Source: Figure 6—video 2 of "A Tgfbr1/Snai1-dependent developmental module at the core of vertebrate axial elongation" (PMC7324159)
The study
The authors ask how the mouse embryo goes from building its trunk to building its tail. They use gene expression data, mouse mutants and imaging, with attention to the genes Snai1 and Tgfbr1.

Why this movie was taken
It is the control for a matching movie of an embryo lacking Snai1 in the epiblast. It films the caudal part of a live, cultured E8.5 mouse embryo, wild type apart from one copy of the LuVeLu transgene (LuVeLu +/0), a fluorescent reporter of expression of Lfng, a gene linked to somite formation. The signal is shown in white on black; brighter means more reporter. Two-photon z-stacks are shown as 3D views. After a title card, the first part shows the embryo at time 0 (5 µm z-steps); the second part is a time-lapse (10 µm z-steps), one stack every 8.5 min, with the printed clock ending at 4 h 32 min. In the time-lapse, A (anterior) is up and P (posterior) is down; scale bar 70 µm.

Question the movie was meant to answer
Where in the caudal part of a control embryo is the Lfng reporter seen, and does its signal change over time?

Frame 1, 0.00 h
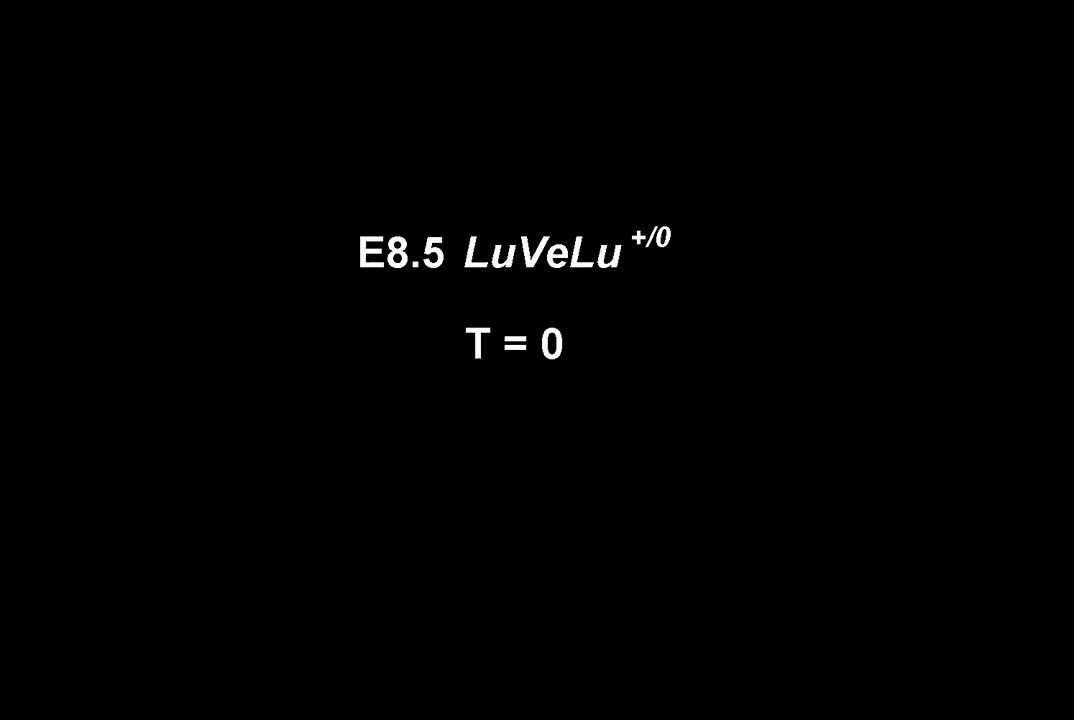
The tail end of an E8.5 mouse embryo is still building its trunk. Progenitors in the caudal epiblast and primitive streak feed cells into the presomitic mesoderm (PSM), two strips flanking the midline whose anterior ends split off as somites. Epiblast cells normally undergo an epithelial-to-mesenchymal transition to enter the mesoderm, and Snai1 promotes that step, which is why the matching movie removes it from the epiblast.

In the PSM, Notch, Wnt and FGF signalling drive a segmentation clock. Lfng, a glycosyltransferase that modifies Notch, is one of its cyclic genes: other work shows its expression sweeping from posterior to anterior about every two hours, then settling near the next somite boundary. LuVeLu uses Lfng regulatory sequences to drive an unstable Venus protein with a short-lived transcript, so its fluorescence can fall as well as rise. It reports Lfng promoter activity with some delay, rather than Notch activity directly. This control, with Snai1 intact, asks where that activity lies and whether it cycles; four and a half hours could cover about two cycles.

The embryo's state cannot yet be judged: this frame is only a title card giving stage, genotype and T = 0, so its darkness says nothing about reporter expression.

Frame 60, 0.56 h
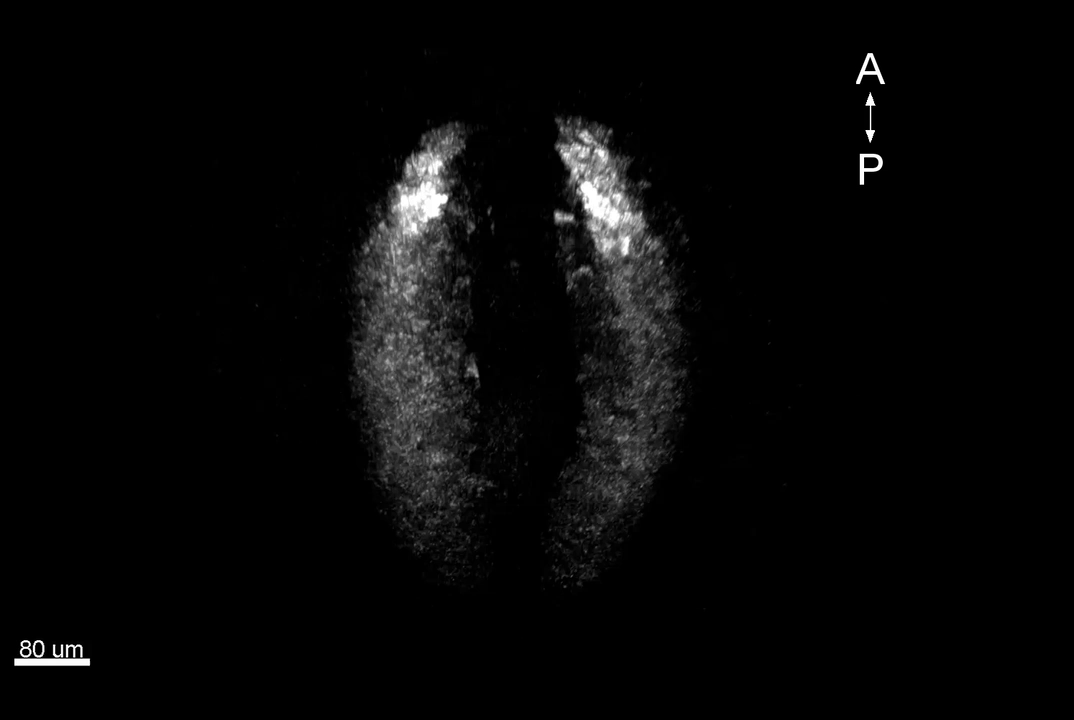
The PSM on both sides of the embryo is expressing the Lfng reporter in two domains: a compact, intense band in the anterior PSM, and a weaker, broader domain reaching back toward the tail end. The anterior band probably marks cells nearing segmentation, where in other work the clock slows and Lfng expression condenses near the next somite boundary. Dimmer Venus just anterior to it could be left over from the previous cycle, and the posterior domain could be a newer wave, but one stack cannot show direction.

The bands lie at similar levels on left and right, consistent with matched clock phases; their small offset may come from the viewing angle. The midline between the strips is nearly dark, as expected if the reporter's Lfng sequences act mainly in paraxial mesoderm, with only a few bright cells along the medial edges.

With no running clock, this is still the T = 0 stack, so no 0.56 h change can be inferred.

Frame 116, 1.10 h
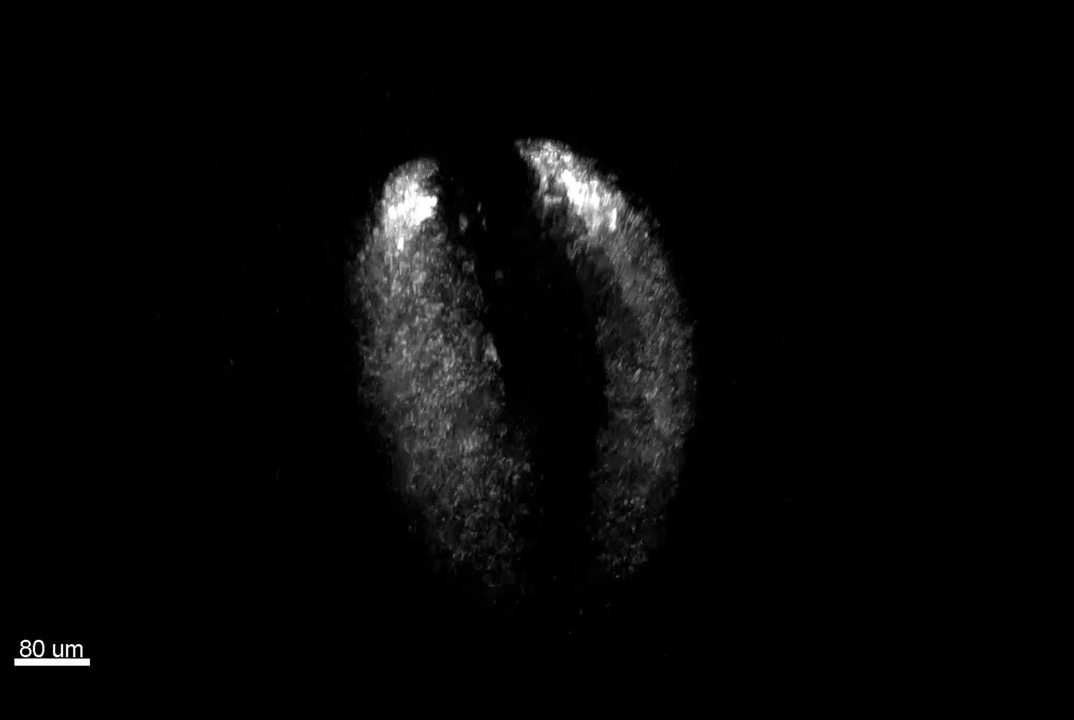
The embryo itself has not changed: this is still the T = 0 stack, now turned in 3D, so the narrowing of one PSM strip and the widening of the other reflect viewing angle rather than tissue movement or changed Lfng activity. Individual bright cells keep their identity through the turn, and no wave has advanced.

The oblique view does show how the reporter is organised in depth. The intense domain stays confined to the anterior PSM on both sides, so it is a true regional peak rather than an effect of overlapping tissue, as expected where the clock probably slows before segmentation. The left-right offset of the bands shifts with the tilt, which supports reading it as a perspective effect and leaves matched clock phases plausible. The gap between the strips also stays largely dark, so most axial tissue probably lacks detectable Venus, although weak or deep signal could be missed. Whether the posterior domain is a new wave still awaits the time-lapse.

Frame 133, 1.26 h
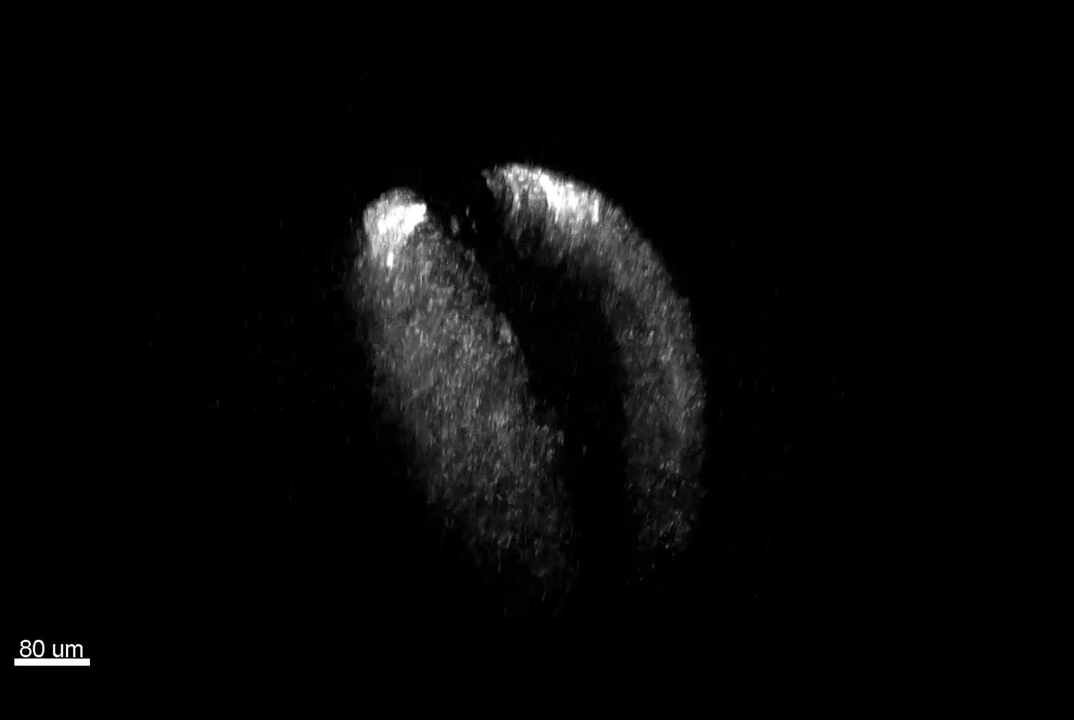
The embryo has still not advanced in time. The T = 0 stack is only turned further, so the PSM shows no clock progress, and the same bright cells keep their places within the tissue.

The steeper view does add some anatomy. One PSM strip now shows a broad face while the other is seen closer to edge-on as a thin arc, so the Venus-expressing mesoderm seems to form two curved plates inclined to each other, probably following the curvature of the caudal embryo around the midline. The weaker posterior expression spans much of each plate, suggesting that many PSM cells, rather than a surface subset, have recently transcribed the reporter. The intense anterior band also extends into the depth of the tissue, as expected if neighbouring cells approaching segmentation share a similar clock phase. The apparent stretching of cells along the depth axis probably reflects poorer axial resolution, so it is not evidence of cell elongation.

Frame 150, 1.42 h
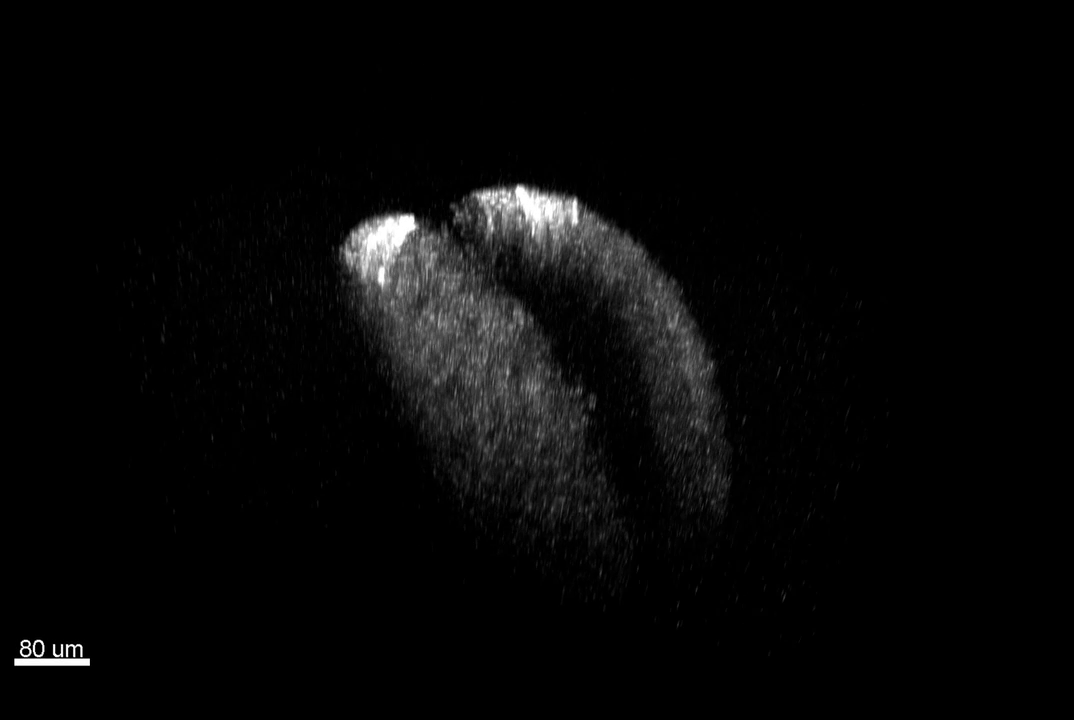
The PSM is still at T = 0 and is only being turned further. The same brightest cells stay with the anterior band on each side, so there is no wave movement or change in Lfng reporter output to report.

This angle shows how abruptly expression changes along the PSM: strongly Venus-positive cells give way to the dimmer posterior domain over a short distance, with a lone bright cell near the edge on each side. Anterior PSM cells may therefore be in a distinct regulatory state, rather than at the top of a smooth gradient. In other mouse work, Mesp2 promotes Lfng expression there, and it could contribute here, though it is not imaged.

I should soften my earlier claim about the band's depth: its streaks follow the viewing depth axis, so blur probably exaggerates how deep the intense expression extends.

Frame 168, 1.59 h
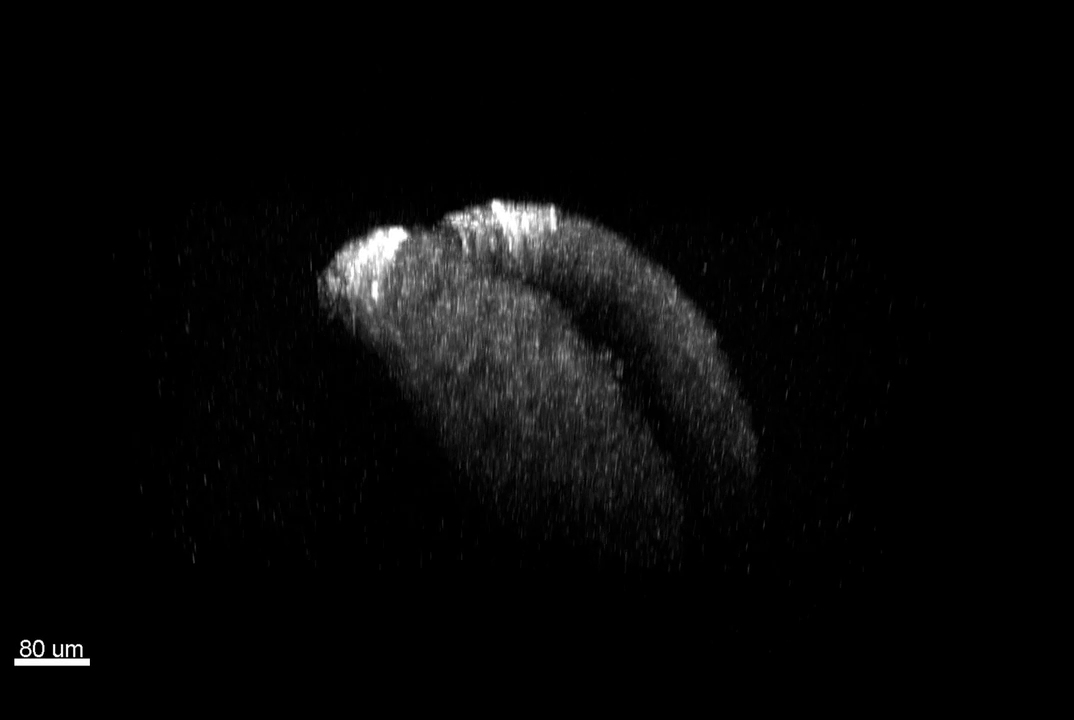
The PSM is still in its T = 0 state. The stack has only tilted further, so the narrowing of the dark midline gap is foreshortening, not the two strips converging, and the Venus pattern has not advanced.

With the near PSM plate now more face-on, its posterior cells form one broad, fairly even field with no second sharp stripe. In other mouse work, a broad posterior Lfng domain paired with a narrow anterior band is typical of an early phase of the cycle. This embryo may have been caught there, with posterior cells roughly in phase and anterior cells finishing the previous wave, although Venus lag makes that phase assignment approximate.

The field fades toward the deepest part of the plate. Those cells may express less Lfng reporter, but light loss with depth could produce the same decline, so the posterior and outer limits of expression remain uncertain.

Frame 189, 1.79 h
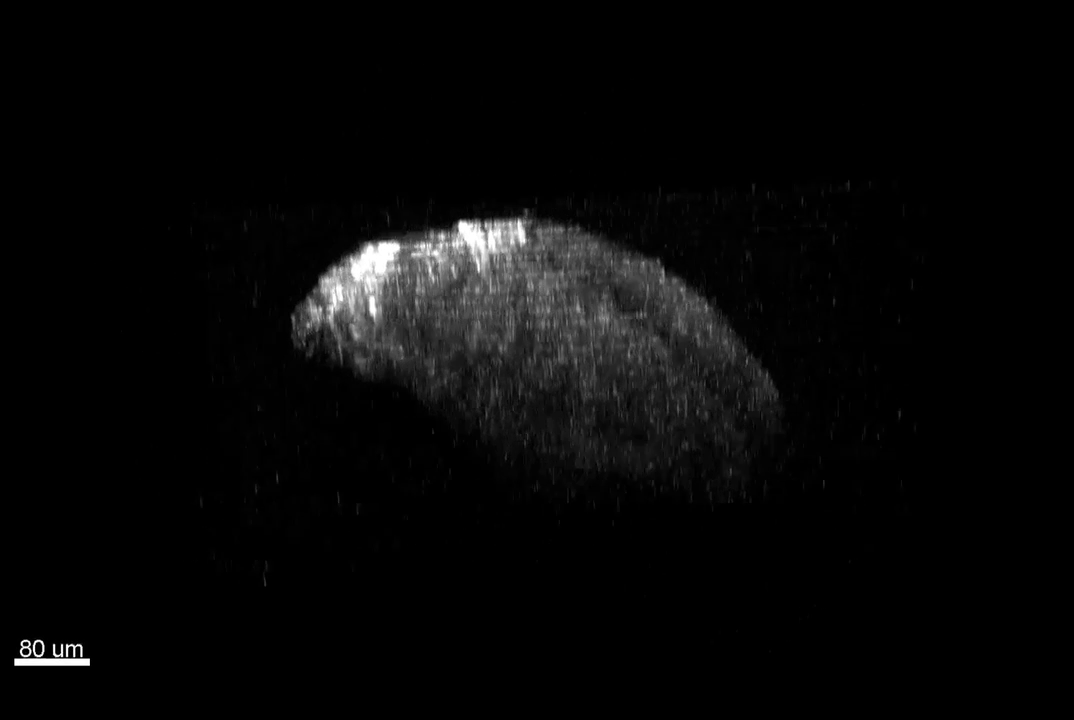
The PSM is still at T = 0. The stack has turned almost side-on, so the two strips now overlap and the dark midline gap nearly closes in projection. The mesoderm has not fused across the axis, and the fuller posterior field does not mean that more cells have switched on the Lfng reporter.

This profile shows that the caudal mesoderm arches, with the posterior PSM curving away to greater depth than the anterior bands. That bend probably reflects the curved caudal end of an E8.5 embryo, and it means that position along the body axis and imaging depth are partly mixed. Some of the posterior dimming could therefore be light loss. The sharp step between the anterior bands and neighbouring dimmer cells at similar depth is harder to explain that way, so it more likely reflects a real difference in recent Lfng promoter activity. Whether either domain cycles remains untested.

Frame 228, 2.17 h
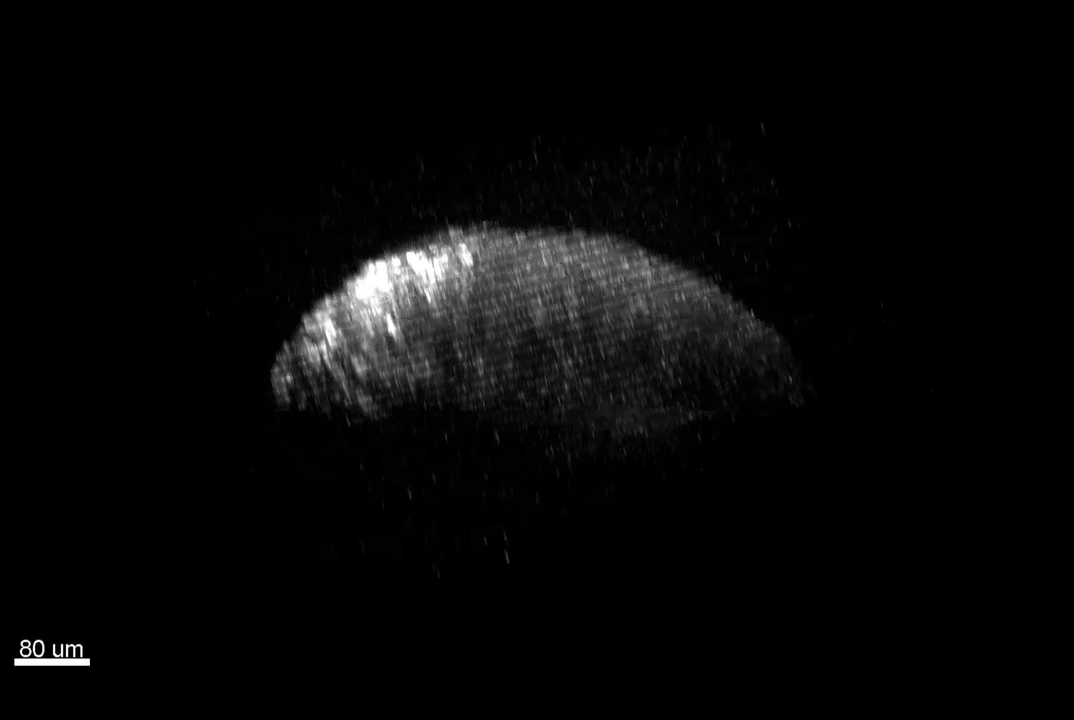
The PSM is still at T = 0, with the stack now turned almost fully into profile. The left and right anterior bands close up in projection without any cell movement or advance of a wave. If this view looks roughly across the body axis, their near-alignment means both sides peak at nearly the same axial level, which strengthens the case for matched clock phases.

The profile also corrects my description of the bend: the tissue is domed, curving deeper at both its anterior and posterior ends. Anterior cells well below the surface remain clearly Venus-positive, while posterior cells at comparable depth are much dimmer. Depth-related light loss alone therefore probably cannot explain the posterior dimming, although scattering may differ between regions. More likely, anterior PSM cells have accumulated more reporter, perhaps because their oscillations are slower and each pulse lasts longer. Only the time-lapse can test that.

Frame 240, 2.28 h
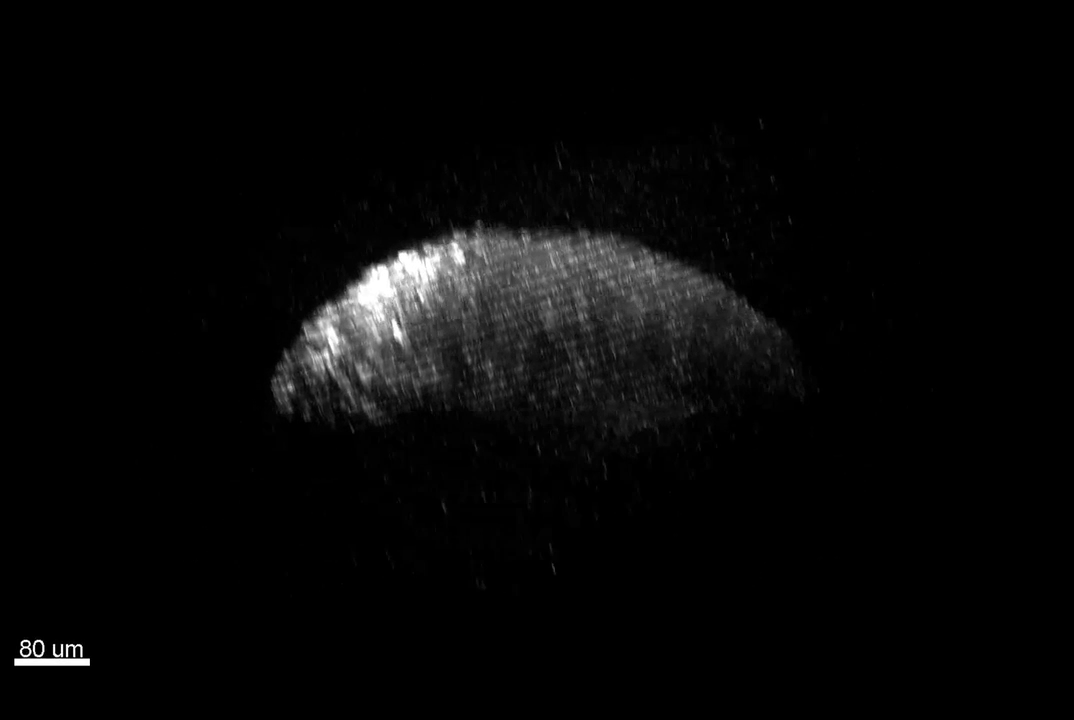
The PSM is still at T = 0 and has turned only slightly further. The same bright anterior cells keep their order and their neighbours, so neither the mesoderm nor the Lfng reporter pattern has changed, and the small shift between near and far cells is parallax.

I should soften my last note: the left and right strips overlap in this profile, so their peaks cannot be cleanly assigned to each side. The view excludes a large left-right mismatch but cannot show fine synchrony of their clocks.

The strongest Venus expression lies near the imaged surface of the anterior PSM, with weaker cells beneath and anterior to it, and a dim zone separates the deeper anterior cells from the posterior field. That zone could be a trough between successive waves of Lfng transcription, but light loss under the dome could also produce it. A trough should move or refill over time, which the time-lapse can test.

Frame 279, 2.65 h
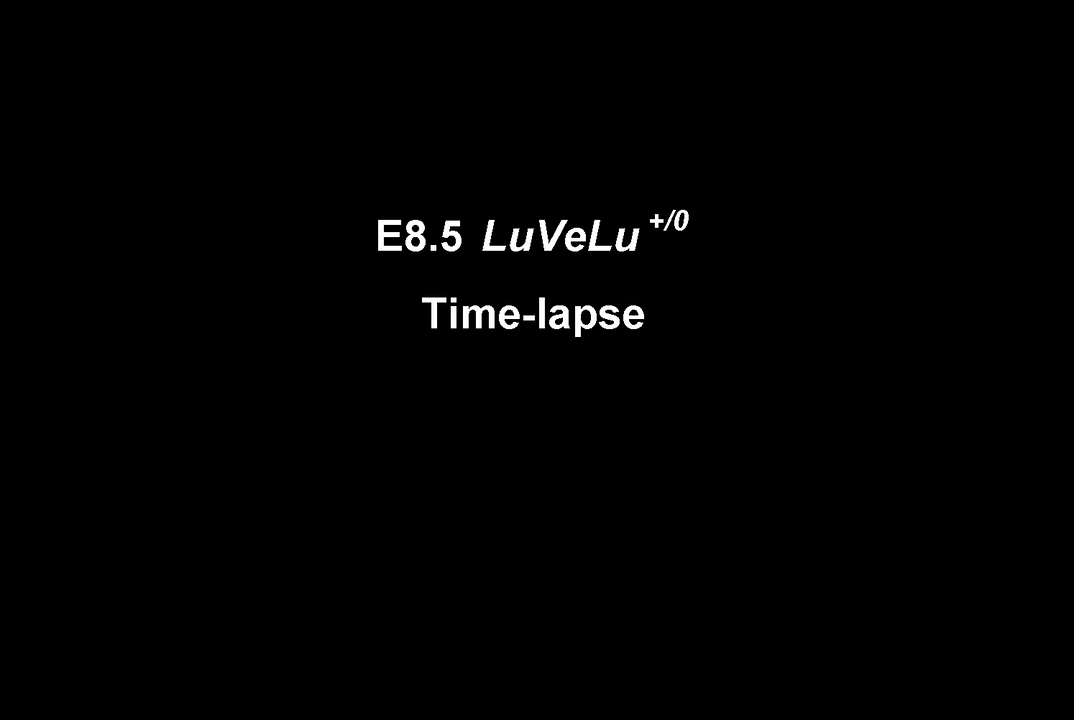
The embryo has not visibly changed. The T = 0 stack ends and a title card introduces the time-lapse, so the loss of signal does not mean the PSM has switched off the Lfng reporter.

The last T = 0 view, labelled along its anterior-posterior axis, confirms that the intense Venus domain is anterior and the dimmer, broad field is posterior. It also shows that the profile was seen roughly from the side, as I had assumed, so the dome is a real bend along the body axis.

The time-lapse can now test the cycle. If posterior cells hold a newer wave, their Venus should narrow and move anteriorly while the old anterior band fades, and the posterior field should later refill. At one stack every 8.5 min, a cycle of about two hours, as known from other work, would be sampled roughly 14 times. A band that merely persists would instead suggest stable anterior expression or slow Venus turnover.

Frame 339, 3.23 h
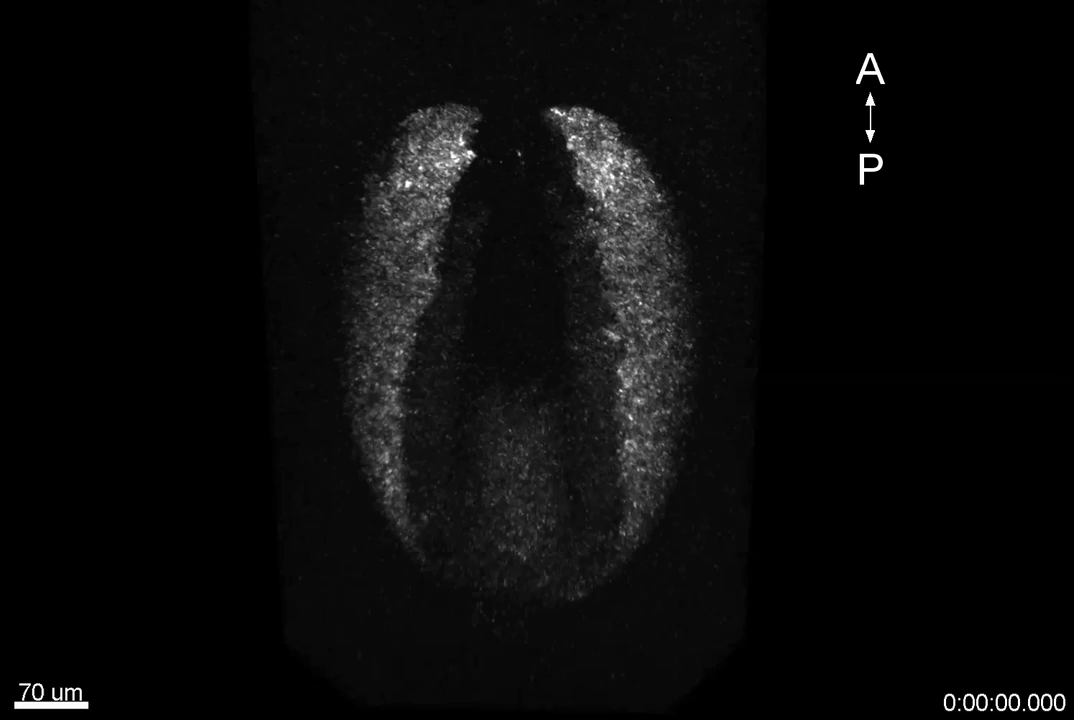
The PSM is at the start of the time-lapse (the printed clock reads zero), so this is a baseline rather than a change over the labelled interval. Venus fills both PSM strips along most of their length, about twice as strong anteriorly as midway, and the strips taper and curve toward each other at the tail end. Many PSM cells have therefore transcribed the Lfng reporter recently, at broadly similar levels on the two sides.

The compact anterior band and sharp step of the T = 0 stack are not evident here. Different sampling, rendering or acquisition time could explain that, so I would not read the difference as wave movement.

Between the posterior ends of the strips lies a faint, diffuse patch that was barely detectable at T = 0. It probably marks the primitive streak region or newly ingressed mesoderm: in younger mouse embryos LuVeLu is active in the primitive streak as well as in formed mesoderm (PMC9340547). Autofluorescence is possible too. Rhythmic brightening there would favour reporter activity.

